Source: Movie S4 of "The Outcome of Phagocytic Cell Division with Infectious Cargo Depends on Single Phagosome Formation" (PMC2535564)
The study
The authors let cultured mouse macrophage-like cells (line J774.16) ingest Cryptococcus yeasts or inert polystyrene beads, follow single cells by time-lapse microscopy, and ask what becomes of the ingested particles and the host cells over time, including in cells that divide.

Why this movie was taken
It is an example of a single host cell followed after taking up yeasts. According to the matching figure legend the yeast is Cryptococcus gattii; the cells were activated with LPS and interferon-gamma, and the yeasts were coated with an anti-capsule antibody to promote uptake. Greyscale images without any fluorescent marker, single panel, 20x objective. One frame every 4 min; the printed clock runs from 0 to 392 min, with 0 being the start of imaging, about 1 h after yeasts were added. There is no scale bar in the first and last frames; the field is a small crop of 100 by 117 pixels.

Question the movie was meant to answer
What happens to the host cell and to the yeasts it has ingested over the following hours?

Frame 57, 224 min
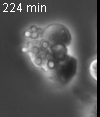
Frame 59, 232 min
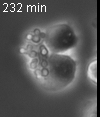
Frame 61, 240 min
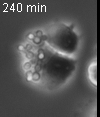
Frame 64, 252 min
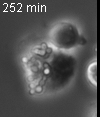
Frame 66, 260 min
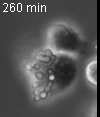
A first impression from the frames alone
Yeasts next to one future daughter end up with the other late in cytokinesis. Seen: the furrow cuts in from the side opposite the yeasts. At 232-240 min four yeasts lie against the upper lobe, and until 248 min that cell still reaches toward them. By 252 min they move with the lower daughter and the upper one has rounded up without visible yeasts. Inference: the final cut may curve around the yeast mass, or cytoplasm holding the yeasts may flow through a late opening into one daughter. Linked phagosomes could make the load too stiff to cleave, so it goes to one cell as a block. The background does not explain how a load spanning the furrow becomes one-sided.

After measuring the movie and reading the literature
Yeast clump leaves one daughter for the other
In one dividing macrophage, a clump of yeasts lying beside both halves shifted as a unit and stayed with the lower daughter, but the authors label the yeasts as already expelled, so this may be an outside clump stuck to one daughter and not cargo sorted by the cell.

The test that matters most cannot be run: nothing in this movie shows whether the yeasts are inside the macrophage when it divides. There is no membrane marker, and the Methods passages read mention no inside/outside stain. The claim is therefore limited to one division.

What is seen is real. As a macrophage with Cryptococcus gattii divides, four yeasts beside its upper half end up next to the lower daughter. On a scale from upper body (0) to lower body (1) the cluster goes from -0.19 at 232 min to 0.11 at 240 and 0.52 at 252 min, then stays at 0.49 to 0.63. That is only about the midline, so its final side rests on the bright gap. The gap test favours the upper cell at 232-240 min and clearly the lower one from 252 min; at 244-248 min it depends on the exact line drawn. A branch of the bright crack already runs up between the main yeast mass and the upper lobe at 232 min.

Tracking changes the picture. The cluster is not alone: all 4 tracked yeast features move the same way against almost still cell bodies. Three of them start above the midpoint and one starts beside the lower body; all four finish past the midpoint. Most spacings hold, but two stretch by 17-18%, so the raft is cohesive and not perfectly rigid.

The authors place an extrusion arrow on this cell at 144 min, well before cleavage, and the cluster protrudes past the bright rim during rounding. Against this, some yeasts overlie the body and pale ones later lie within the lower cell's lamella; contrast does not decide. My earlier 12-pixel 'jump to the edge' failed a recheck and is withdrawn. An outside or partly outside raft sticking to the lower daughter is the most likely account (inference). A furrow skirting an internal load, late flow, and optical overlap remain possible; none is shown.

None of the 3 other movies shows a group changing daughter. S2 has one yeast in the neck that goes to the lower cell. No bead movie exists.

Inheritance by one daughter is the source paper's own main result, for C. gattii 53% against 24% expected, linked to single phagosomes. Figure 5B contains this event without comment. In the nearest outside paper opened, cargo in the furrow makes cytokinesis fail. What remains new is the late timing and bent crack in one cell, of modest interest.

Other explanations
(a) Intracellular load going to one daughter as a block because cleavage skirts linked phagosomes: about 0.2. For: bent crack, near-constant spacing, open brightness toward the upper lobe to 240 min. Against: extrusion label; cluster beyond the rim at 188-208 min. 'Too stiff to cleave' is untested.
(b) Cytoplasm flowing through a late opening: about 0.08. For: two spacings stretch by 17-18%. Against: no narrowing through a neck is seen, and the motion is mostly shared.
(c) The four yeasts were always on the lower cell's side, with the upper lobe overlapping them: about 0.15. For: the crack's upward branch at 232 min; only a small gap-test difference then. Against: no gap toward the upper lobe at 236-240 min, although halo could hide a thin one.
(d) Drift or tracking artefact: under 0.02; the cell bodies do not share the motion.

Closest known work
Nearest: PMC2535564 (source, opened): one-daughter inheritance of Cryptococcus, by phagosome fusion, and extrusion around mitosis. What is left as new: the late timing (240-252 min) and bent crack in this one cell, with no single giant phagosome visible. 
PMC4936369 (opened in passages): Salmonella colonies in the furrow block cytokinesis; it cites beads, Chlamydia and engulfed cells doing the same. Differs: here division completes. 
PMC1988836 (opened in passages): extrusion and transfer between touching macrophages. Differs: not dividing sisters. 
PMC1976318: opening only in search results, not opened.

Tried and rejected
The template-matched 12 px jump toward the edge was rejected on recheck: wrong direction and weak match. Yeast contrast as an inside/outside test is not decisive. Automatic thresholds for the cell bodies were noisy, so centres are partly hand-read. Perfect rigidity is rejected: two spacings change by 17-18%. Searches on furrow obstruction, entosis, Coxiella and Leishmania found no furrow skirting yeast cargo, in openly licensed titles and abstracts only.

